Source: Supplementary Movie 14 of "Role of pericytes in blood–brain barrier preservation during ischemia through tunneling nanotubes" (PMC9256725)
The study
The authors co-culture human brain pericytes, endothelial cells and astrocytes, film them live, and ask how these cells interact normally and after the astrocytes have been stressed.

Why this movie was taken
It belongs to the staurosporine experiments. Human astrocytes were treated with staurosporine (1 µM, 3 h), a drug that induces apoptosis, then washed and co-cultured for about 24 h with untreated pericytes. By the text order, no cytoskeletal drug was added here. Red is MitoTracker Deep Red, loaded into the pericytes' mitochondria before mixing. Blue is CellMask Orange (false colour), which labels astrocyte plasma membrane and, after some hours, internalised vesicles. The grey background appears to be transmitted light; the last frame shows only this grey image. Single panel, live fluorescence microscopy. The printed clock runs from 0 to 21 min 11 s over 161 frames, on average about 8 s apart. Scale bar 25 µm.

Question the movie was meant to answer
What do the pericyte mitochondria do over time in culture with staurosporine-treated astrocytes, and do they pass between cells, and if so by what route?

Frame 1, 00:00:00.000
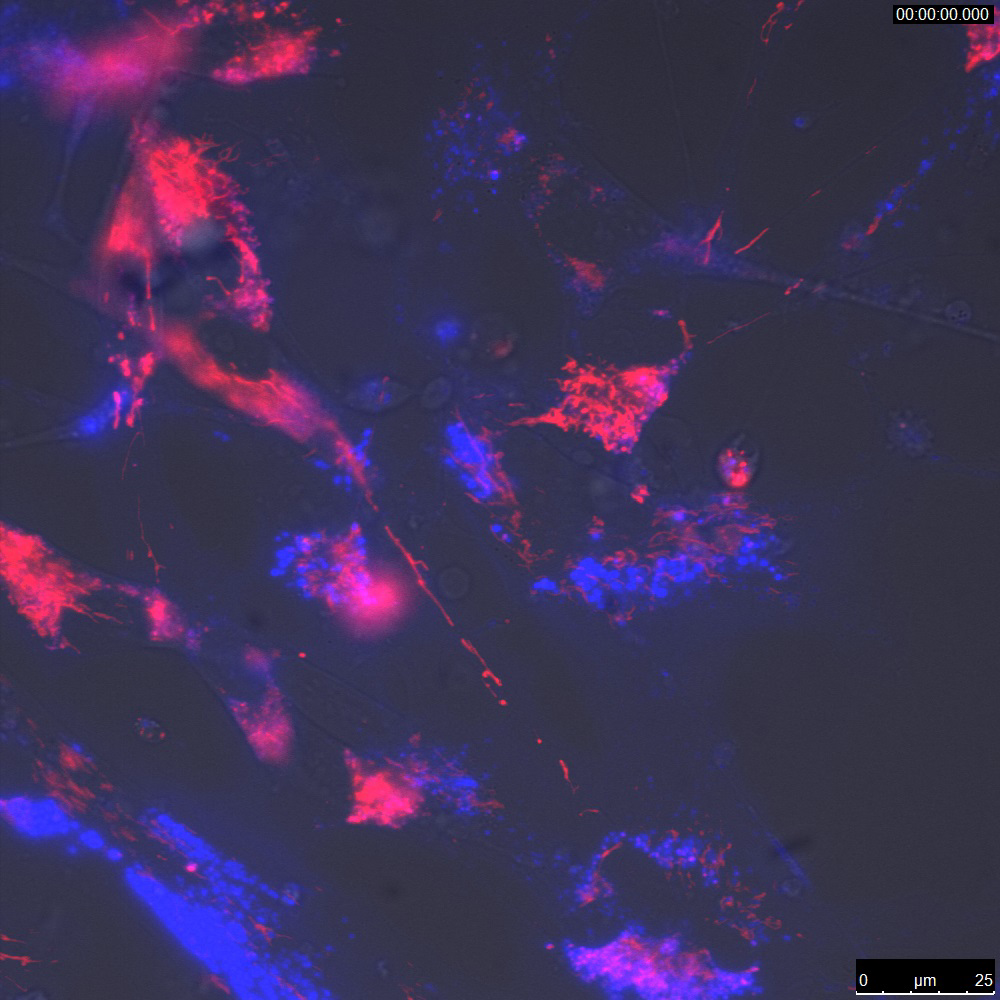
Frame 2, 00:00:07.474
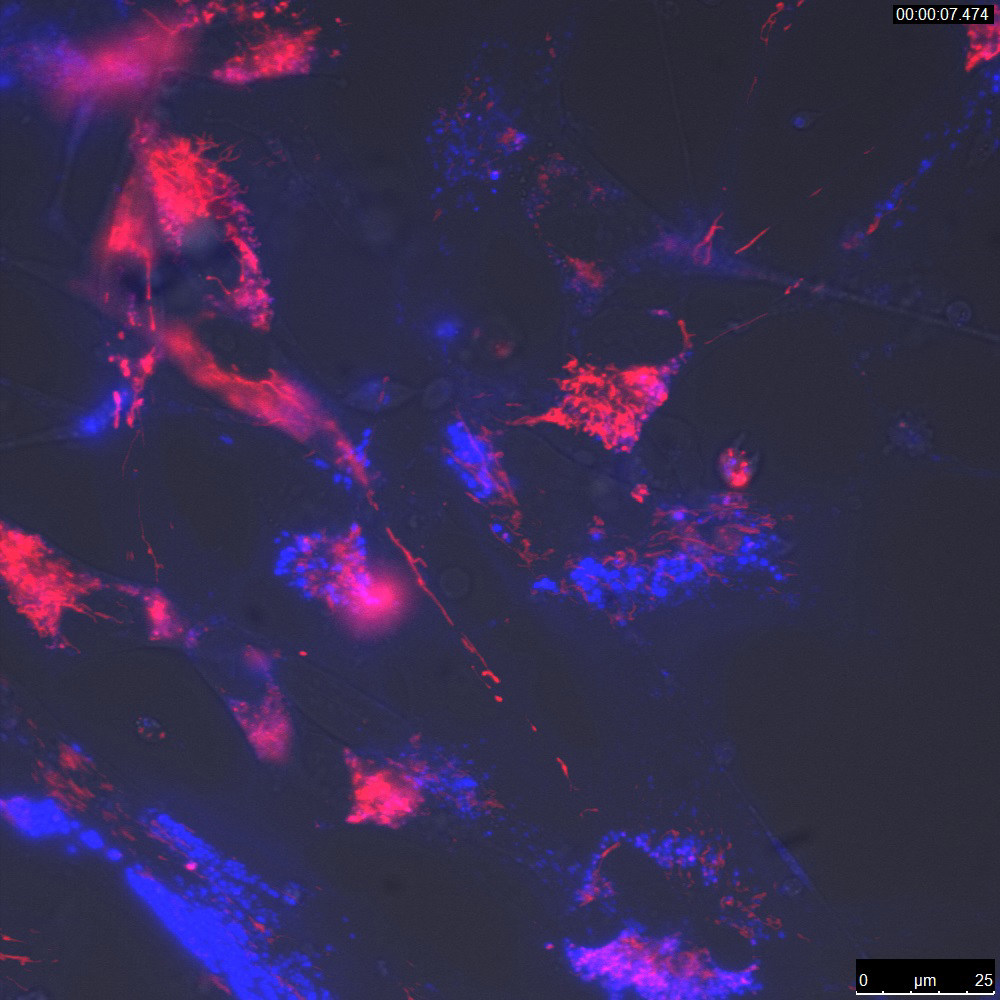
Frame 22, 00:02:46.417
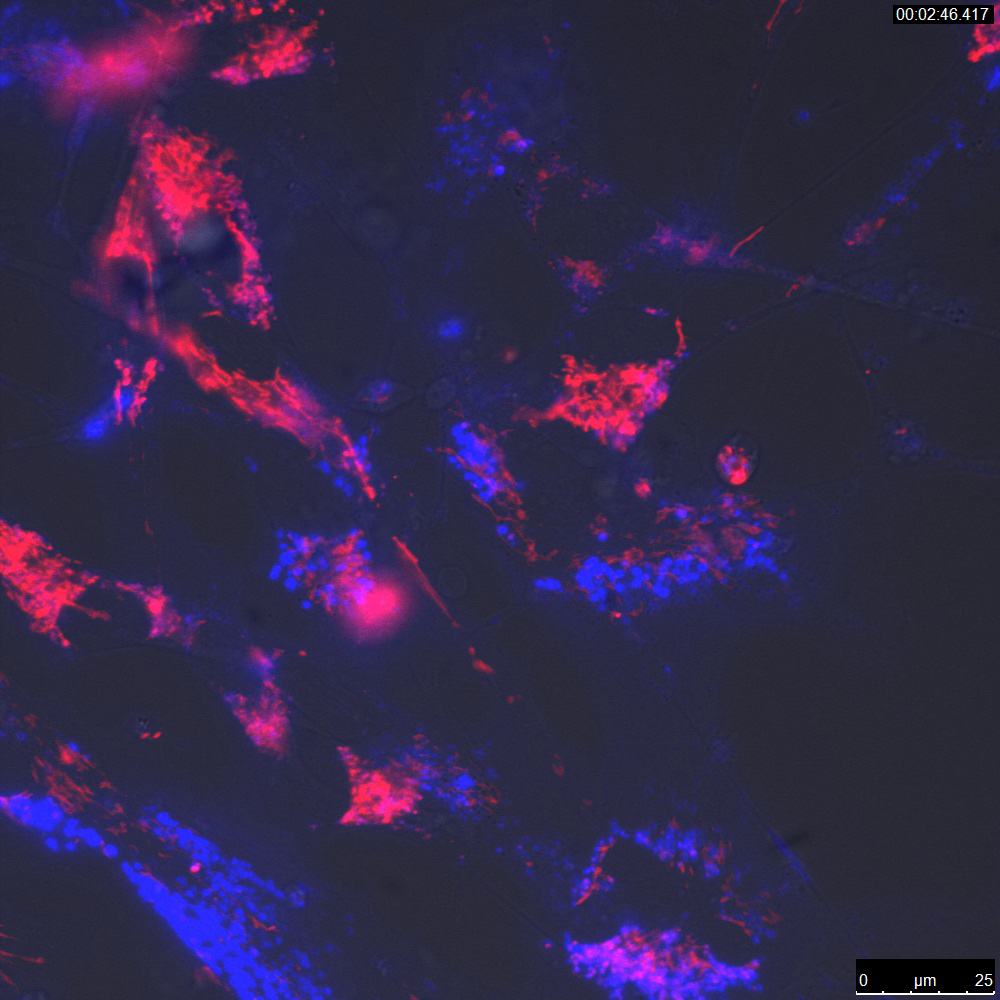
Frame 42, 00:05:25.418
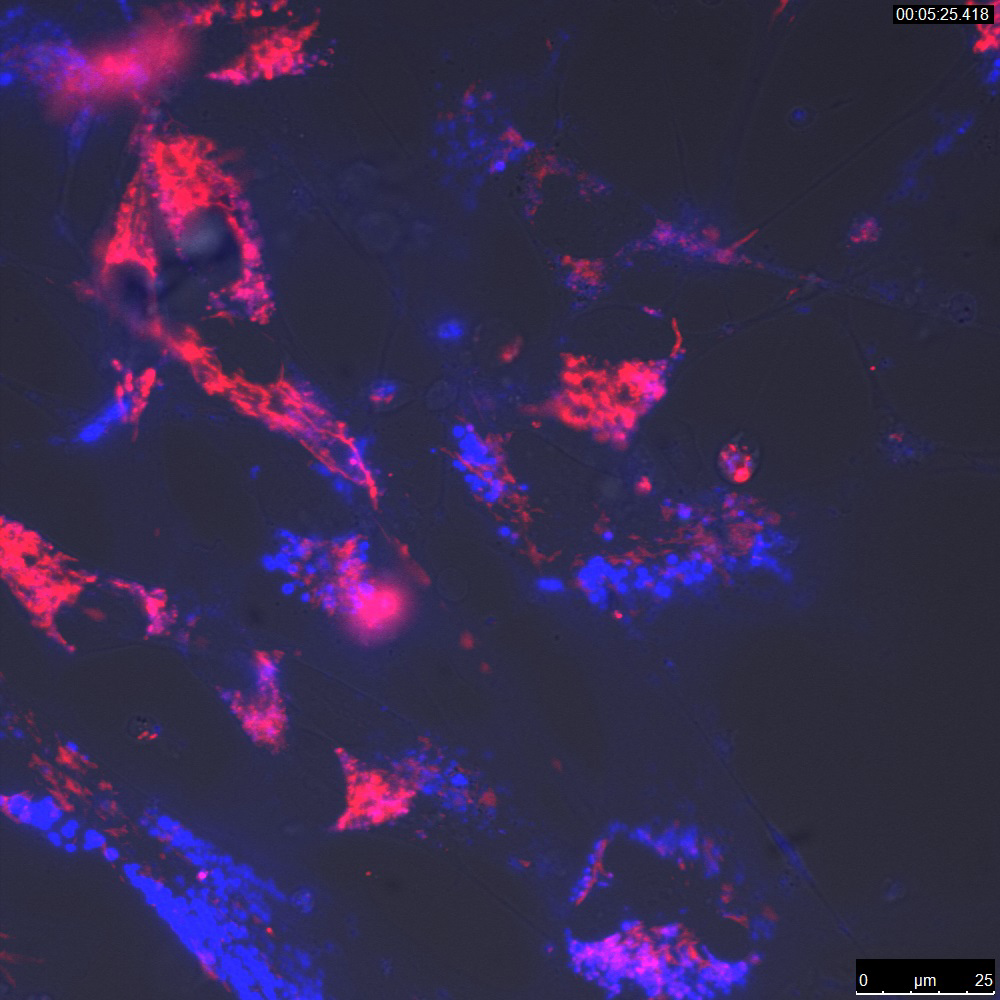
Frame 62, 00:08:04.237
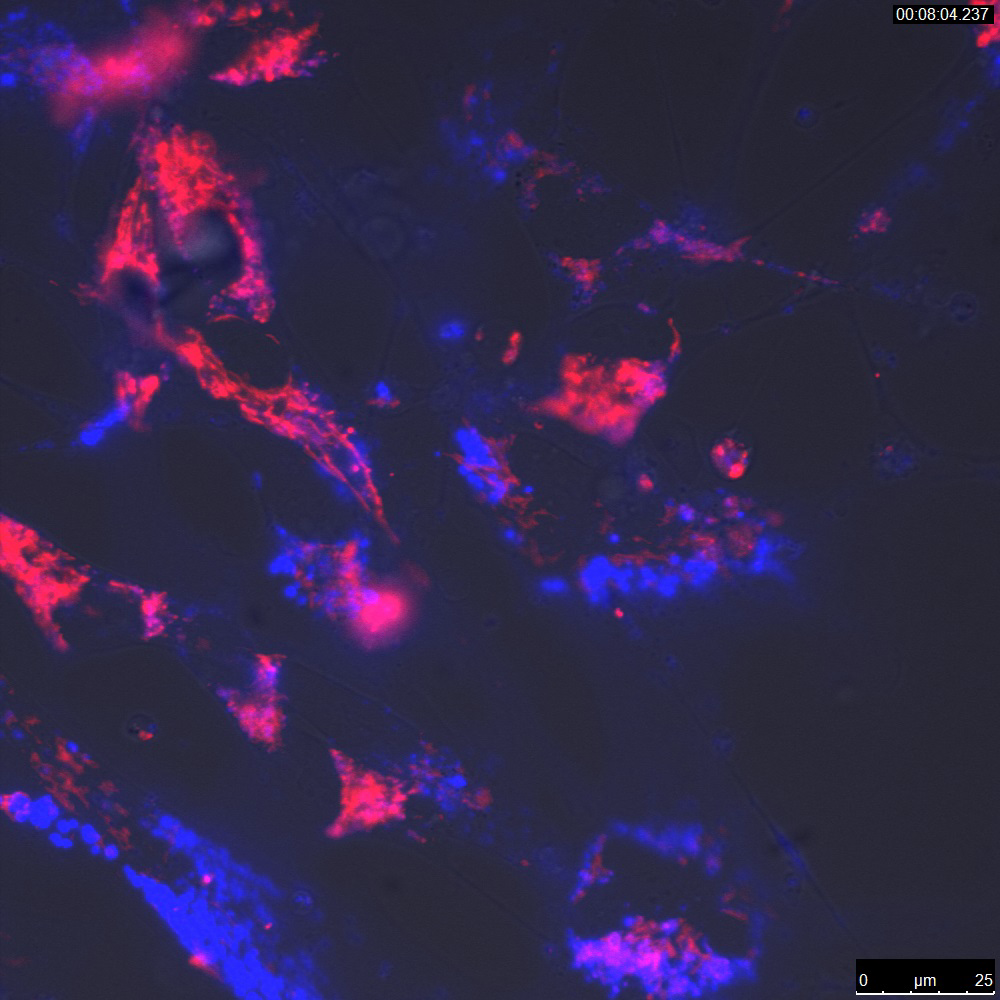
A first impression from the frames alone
Pericyte mitochondria flank a refractile rounded body that later shows mixed-label speckles: possible cell engulfment. Seen: a bright, rounded body more than 10 µm across in transmitted light lies between two MitoTracker-rich arms throughout. It first looks almost unlabelled. A MitoTracker haze lies over it by the middle of the movie, and from about frame 129 a cluster of MitoTracker and CellMask speckles is resolved on it. A bright spot with both labels appears at its lower edge from about frame 119. It is still the most refractile object in the last frame. Known: phagocytes cup apoptotic cells, and mitochondria are displaced around large engulfed bodies. Inference: this could be a stressed astrocyte being engulfed by a pericyte, a rounded cell lying on top, or a dying pericyte. If it is an engulfed astrocyte, the main exchange here runs from astrocyte to pericyte, and mixed labels need not mean that mitochondria were donated. The notes never discuss this body. A rising focal plane probably explains when the speckles appear, but not why they carry both labels. Inert debris with stained cells climbing over it is a serious alternative.

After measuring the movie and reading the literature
Focus drift likely reveals speckles on refractile body
In one movie, a bright raised body about 13 µm across seems to gain mixed-dye speckles, most likely because the focus rises to its level, and nothing in the movie shows that a pericyte is swallowing a stressed astrocyte.

What could not be tested comes first. This is one body in one movie, without optical sections or nuclear, membrane or death markers. Engulfment, identity and viability are therefore open, and focus change as the cause is an inference.

The body is real: the strongest transmitted-light feature in the field, about 13 µm across, drop-shaped, half smooth and half granular, with a straight-edged stalk. MitoTracker-rich arms flank it from frame 1. The speckles are real too. In a patch tracked with the body, CellMask texture rises from 2.3 to 9.6 between frames 111 and 160.

Most of this timing probably comes from the imaging. Corrected for brightness, MitoTracker sharpness peaks by frame 55 in 8 of 9 comparison regions, and in 5 of 9 ends below half its peak, while CellMask on the body sharpens last. The field-wide red signal also steps up by about a quarter at frames 123-125, just before the reported onset, and steps down at 147-149. Fig. 7A1 shows the same blurring of the central pericyte.

Several measurements do not fit neatly. The left arm is sharpest at the end, with the body, so only the right arm is shown to lie at another level. Three of 9 regions barely lose sharpness. The body's MitoTracker sharpness does not peak late, though its early values are contaminated by label above. The body and right arm move apart in registration, and mean label on the patch rises. Real arrival of material is not excluded.

Nor is the label mix decisive. Three of 7 comparison regions have dual-label fractions close to or above the body's 0.75; the other four are 0.32-0.42. Red and blue puncta on the body are mostly separate. MitoTracker coverage around the body did not increase over time (0.94 to 0.67), a weak test that gives no support to a closing cup.

None of 3 other independent movies showed the arrangement, and none is a true replicate; movie 15 is a crop of this one. Figs 6 and 7 and Suppl. Figs 4 and 5 show nanotubes, rounded cells and death counts, but no engulfment.

I favour a raised, rounded cell or remnant with its own organelles (50%) over debris (20%), arriving material (18%) and engulfment (12%). Non-professional engulfment is documented in 21 of 21 normal lines, and dye transfer without mitochondria is known. Only the pericyte-astrocyte pair would be new, and the movie does not establish it.

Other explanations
1. Inert debris with stained cell material on it (about 20%). For: very strong refraction, straight edge, unlabelled smooth half. Against: organelle-like puncta fill the granular half. Not testable without sections.

2. Real arrival of stained material, or a cell moving over the body, during the movie (about 18%). For: tracked CellMask peak 51 to 111 above background and mean 31 to 39 (f111-160), MitoTracker mean 37 to 59 (f121-160); the body shifted about 19 px down and 20 px right while the right arm went 14 px up and 2 px right. Against: field-wide focus change and brightness steps coincide, and tall defocused objects can appear to shift. Background registrations also disagree between regions.

3. Pericyte engulfing an astrocyte, or having done so (about 12%). For: flanking arms, cell-sized round body, mixed label in the upper range, astrocytes given an apoptosis inducer. Against: MitoTracker coverage around the body did not increase: 0.94 of angles at f5, 0.94-1.00 to f105, 0.67 at f158. This test is weak: the ring also catches neighbouring cells and fading lowers coverage. Completed engulfment, and membrane closure that mitochondria do not follow, remain untested.

4. Dye crosstalk alone: unlikely. Blue excess does not scale with red (5th percentile 30 to 39) and blue puncta are mostly separate from red, though the compressed colour movie limits the test.

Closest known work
Nearest opened: PMC6695441. All 21 normal tissue cell lines tested engulfed dead cells, with z-stacks and crescent nuclei. Same kind of picture; the passages read show no pericyte-astrocyte pair. What would be left as new is only that pair, which this movie does not establish.
PMC13030966 (opened): MitoTracker dyes, Deep Red included, move from astrocytes to neurons without mitochondria; different cells, same caution on mixed label.
PMC12573254 (opened): iPSC pericytes take up amyloid beta, not cells.
PMC12428674 (opened): review; mural cells as corpses.
Abstract only: PMC5824614 (pericyte phagocytosis), PMC3312890 (astrocytes engulf dead cells), PMC5699187 (CellMask-type dye confounders).

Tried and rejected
Withdrawn: my 'central pericyte' window in checks mostly missed the cell. Its figures (s.d. 12.5 to 0.5; dual label 0.76) are replaced by a check (normalised sharpness 0.41 to 0.14; dual label 0.42). That weakens the claim that mixed label is ordinary everywhere, now 3 of 7 regions.
Raw sharpness falls mix fading with focus; replaced by mean-normalised values.
Fixed windows on the moving body replaced by tracked ones.
Integrated-intensity test on the body: not usable, overlying MitoTracker.
Left-arm and long-pericyte registrations: corrupted by focus change, not interpreted.
A window on a small round cell was misplaced and redone: at about (740,480), both labels from frame 1, 54-74% of MitoTracker pixels with CellMask excess, no cup.
Movie 15 as a replicate: rejected, same recording.

